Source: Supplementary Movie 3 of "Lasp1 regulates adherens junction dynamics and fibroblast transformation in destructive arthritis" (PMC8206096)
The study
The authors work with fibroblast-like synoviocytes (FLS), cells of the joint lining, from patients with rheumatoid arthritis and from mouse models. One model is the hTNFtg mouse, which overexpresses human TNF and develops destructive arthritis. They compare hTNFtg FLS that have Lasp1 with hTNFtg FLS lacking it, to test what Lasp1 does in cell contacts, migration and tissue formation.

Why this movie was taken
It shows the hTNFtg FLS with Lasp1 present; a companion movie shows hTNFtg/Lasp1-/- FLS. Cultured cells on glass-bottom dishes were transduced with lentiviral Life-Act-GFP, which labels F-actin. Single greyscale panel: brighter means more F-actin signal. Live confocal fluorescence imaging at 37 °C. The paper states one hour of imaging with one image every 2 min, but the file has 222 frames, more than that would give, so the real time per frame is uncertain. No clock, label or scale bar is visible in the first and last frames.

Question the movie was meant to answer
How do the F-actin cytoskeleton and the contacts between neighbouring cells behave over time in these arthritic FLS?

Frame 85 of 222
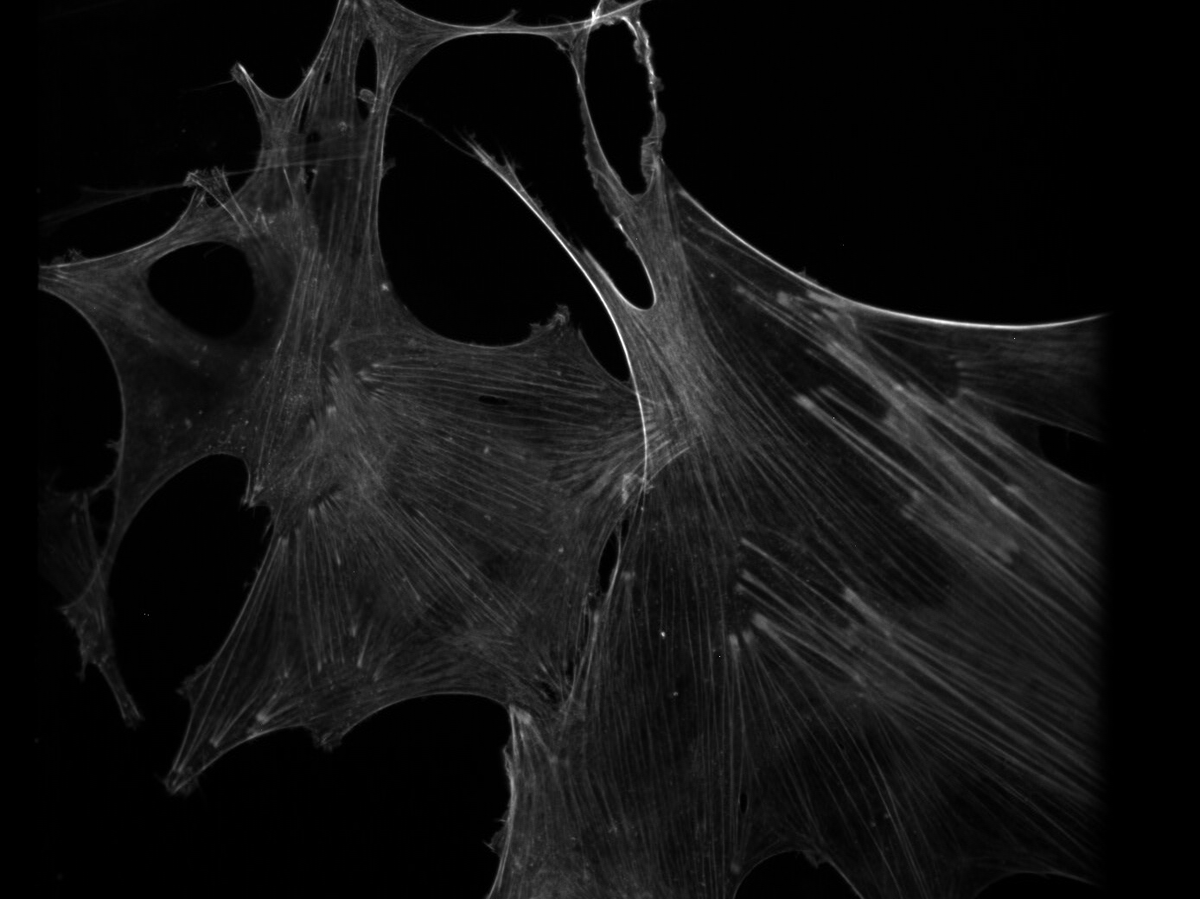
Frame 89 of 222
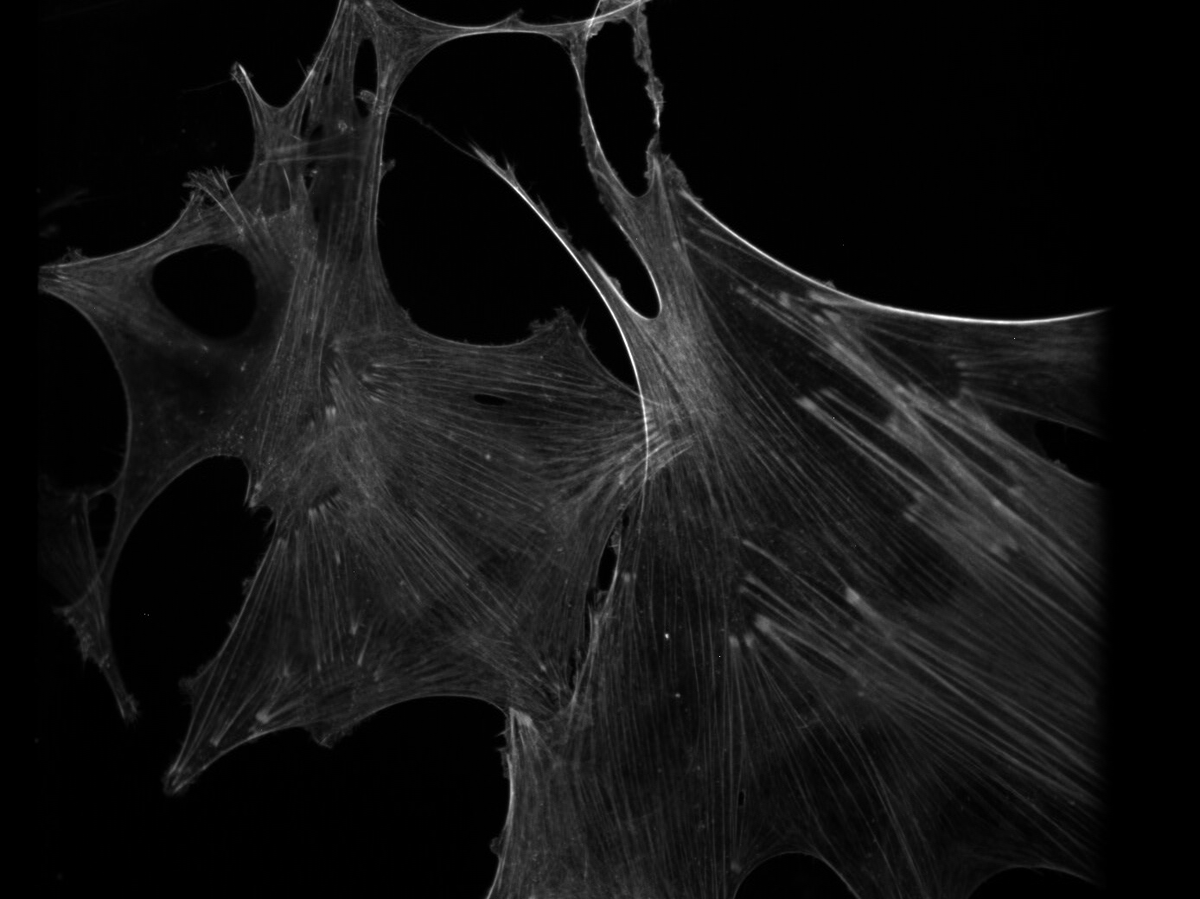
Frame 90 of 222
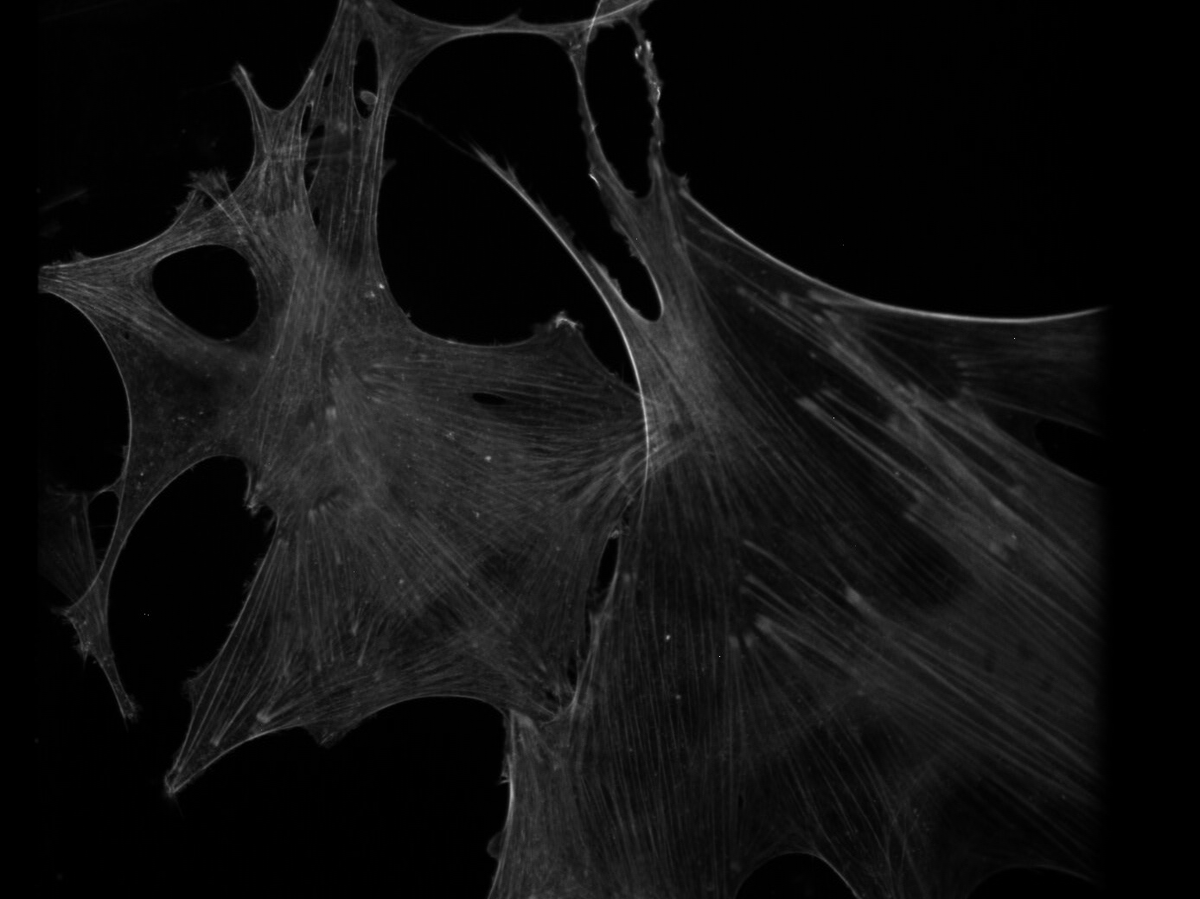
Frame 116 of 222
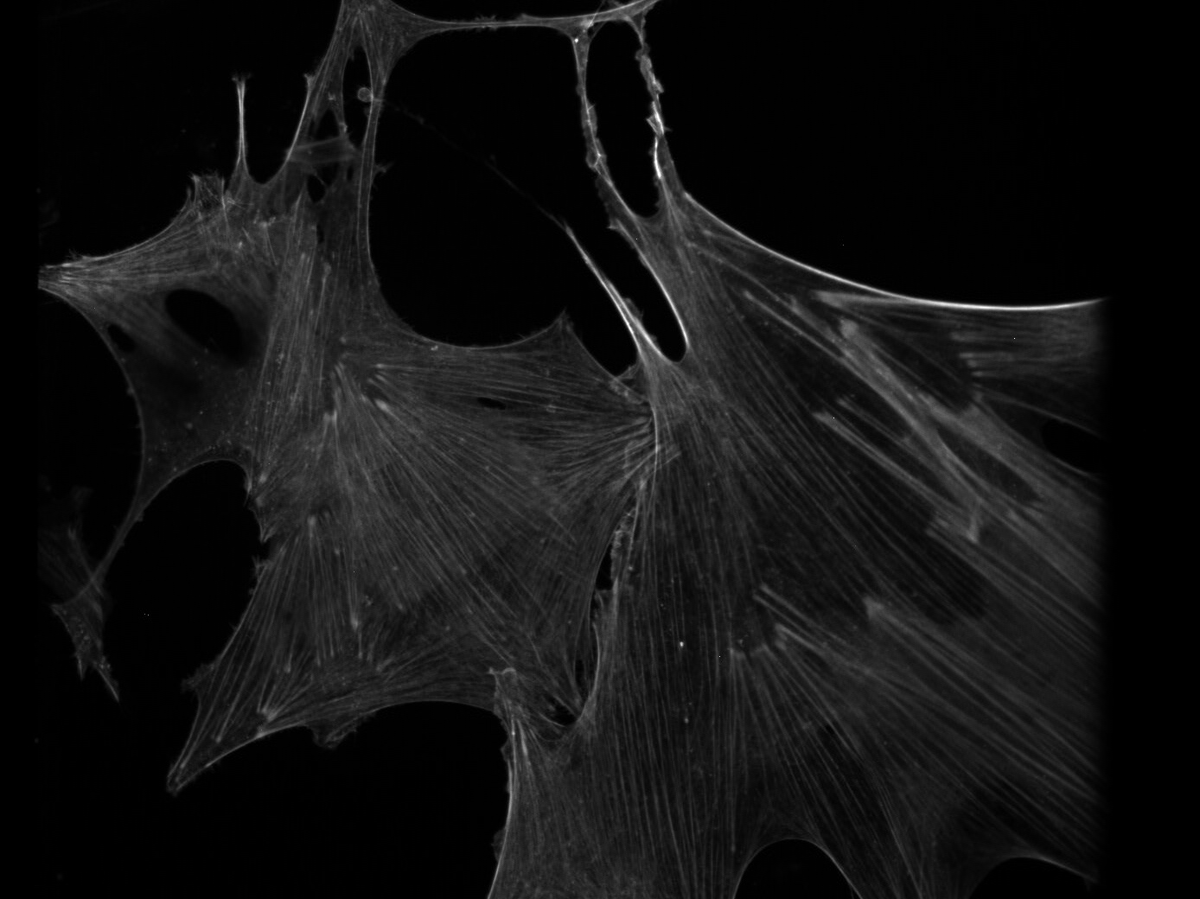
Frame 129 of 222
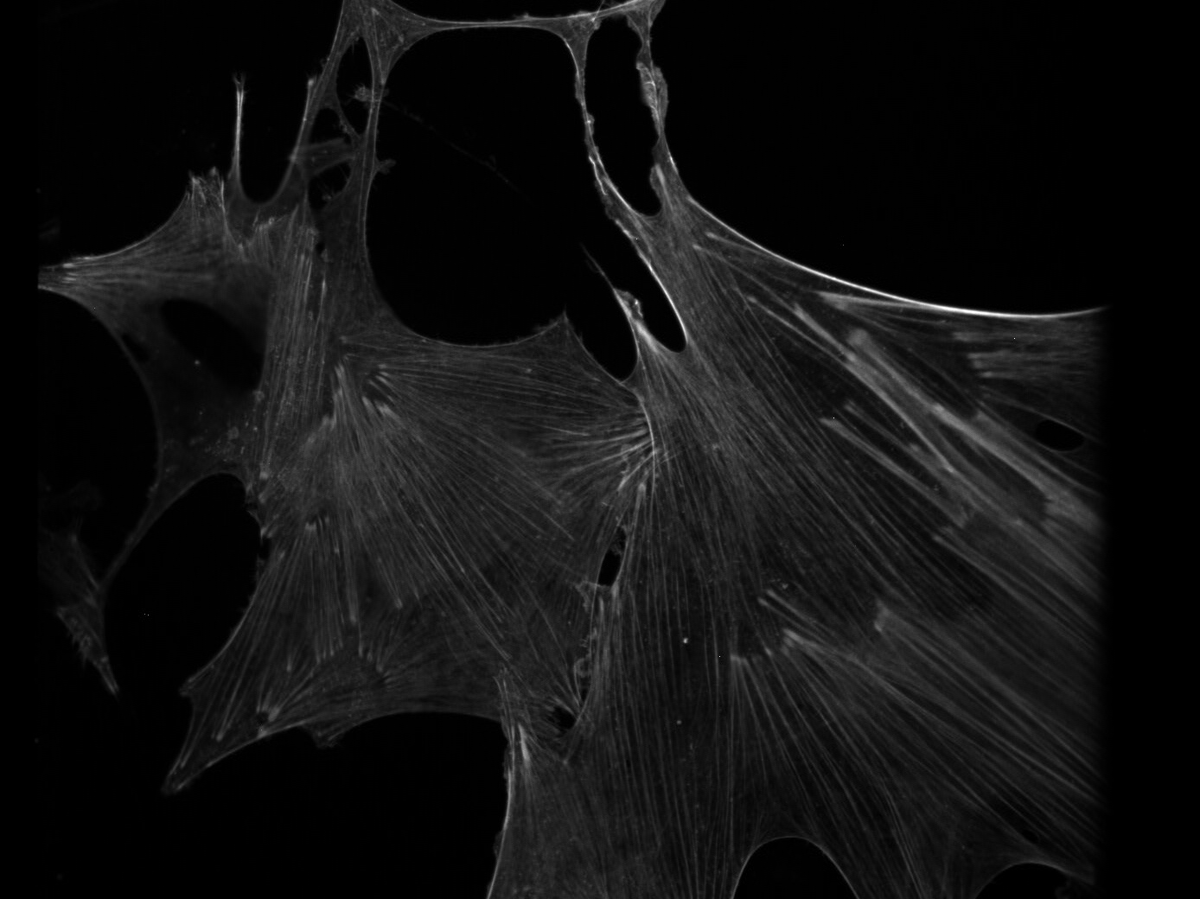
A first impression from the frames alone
Ruffling on the free edge largely stops after about frame 90, while the arc stays and still moves. Seen: from frame 4 to about 76 the arc carries spiky veils and folded crests in nearly every sampled frame (7, 13, 19, 38, 40, 44, 51, 60, 64). They are small at 83-89, and from 95 to 222 the edge is almost smooth, with at most specks. Ruffles continue elsewhere in the same cell and frames (outer strand, inner-strand root at 158, contact slit at 152-184), so general loss of health or signal is a poor explanation. The notes describe single veils collapsing but not this switch. Inference: the edge changes from a probing state to a contractile-cable state, perhaps because tension or curvature suppresses Rac/Arp2/3 locally. The arc keeps gaining ground after the veils stop, which supports veils and arc advance being separate processes.

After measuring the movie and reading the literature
One cell edge stops ruffling and stays smooth
One concave edge of one arthritic joint-lining fibroblast waves thin actin folds for the first third of a movie and is then smooth for the rest, and at one of its two ruffling spots the folds faded as the edge pulled away from anchored fibre ends, though the cause is untested.

The cause cannot be tested in this movie: it carries F-actin only, the frame interval is uncertain and there is one arc of one cell. The local explanation I looked for failed in one of two ruffling spots.

What is seen is firm. A fibroblast's concave free edge throws up spiky veils for about 90 of 222 frames and is then smooth. Ruffle area peaks near 1650 px per frame at frames 31-40, falls to 168 at 61-70 and 32 at 81-90, and is then essentially zero; 0 of 132 later frames have a protrusion over 5 px at x 745-1060. Lower thresholds recover no hidden veils. The arc stays thin and gets brighter, so focus and bleaching are poor explanations.

The first reader's account needs correction. Ruffling rises and decays rather than switching at 90. The arc advances at 0.9-1.15 px per frame from 25 to 100, then averages 0.13, so steady gain is not shown, though advance with little ruffling is (frames 55-100). Tiny folds persist near the upper root. Other edges also decline by 40-70% without stopping, so general quietening is a serious rival.

Concave curvature is an unlikely suppressor: the arc is most curved when it ruffles most. Cable tension remains possible because the arc brightens, but brightness does not significantly predict where ruffles are absent.

At the left spot, veils sit by bright stress-fibre ends, and a gap opens between edge and fibre ends as the last fold goes. With time and position averages removed, frames 31-90 give rho 0.50, above every one of 200 shifted controls. But the right spot gives -0.16, frames 6-30 give no association, frames 6-90 give a non-significant 0.25, and after frame 90 14% of positions are still backed while none ruffles. The order of ruffle end and gap opening is not significant over the spot (rho 0.19). I give this account 0.35, a decaying pulse 0.3 and tension 0.25.

Movie 4, without Lasp1, shows no such loss by eye and one strand gains fins: 0 of 1 repeats.

The paper does not report it: Fig. 3f crops the contact slit, and Fig. 3g and its source data have no time course. The nearest paper opened, PMC3237434, already places fibroblast lamellipodia by focal adhesions; others pair concave edges with cables. Only the natural timed loss on this edge is new. Paxillin plus Rac imaging in z-stacks over many edges would decide.

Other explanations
1. Decaying ruffling pulse or general quietening (handling, growth factor, light, ageing), 0.3. For: rise and decay; all other ruffling edges decline 40-70%. Against: they continue, the arc goes to zero.
2. Tension in the strengthening cable suppresses Rac/Arp2/3 (first reader), 0.25. For: arc brightens and straightens as ruffling falls. Against: brightness does not predict where ruffles are missing in the left hotspot (0.11) or the whole arc at frames 31-90 (+0.22, wrong sign); the right hotspot leans its way but is not significant (-0.37, inside null -0.40 to 0.42). No tension readout.
3. Concave curvature suppresses ruffling, 0.05. Against: curvature is highest (0.0031/px) at the ruffling peak and falls to 0.0020; rho +0.81. Both trend with time.
4. Focus, faintness or splicing artefact, 0.05. Against: arc width, low-threshold counts, no edge jumps at brightness steps. High dorsal folds outside the confocal plane cannot be excluded.
Accounts may act together.

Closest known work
Nearest, PMC3237434 (opened by keyword): fibroblasts on square islands extend lamellipodia after PDGF at corners holding focal adhesions, dependent on paxillin; early dorsal and lateral ruffles at 5-10 min are not spatially restricted. Same: protrusion placed near adhesions, and an early unrestricted phase. Differs: imposed pattern and stimulus. What is left as new is only a natural, timed loss of ruffling on one unconstrained edge.
PMC10482382 (opened) and PMC12527913 (opened): convex edges crawl, concave edges form cables. Differs: epithelia or model, set by curvature; here the edge is concave throughout.
PMC8391736 (opened): concave contractile arcs; lamellipodia increase without myosin IIA. Differs: perturbation, no timed loss in passages read.
PMC3396643 (opened): after blebbistatin washout ruffling subsides and concave arcs form. Differs: drug washout.
PMC2829041 (abstract): adhesion maturation as a protrusion/contraction switch in a model. PMC3898478 (abstract): cAMP stops ruffling with paxillin loss.
Ten searches found no such sequence in synovial fibroblasts.

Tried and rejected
- Curvature as suppressor: wrong sign.
- Focus, bleaching, threshold, splicing: rejected as main cause.
- Complete whole-cell shutdown: rejected, but a general decline remains.
- A rule that ruffles need backing all along the arc: rejected, 1 of 2 hotspots and only frames 31-90.
- Trough/arc ratio correlations 0.60-0.87 not relied on: arc brightness enters the ratio and both trend in time.
- Within-frame median rho 0.39, null 95th percentile 0.26: kept as weaker than the two-way-centred test in a check.
- Fit residual after frame 190 at x below 750 is a fit error at the bending root.

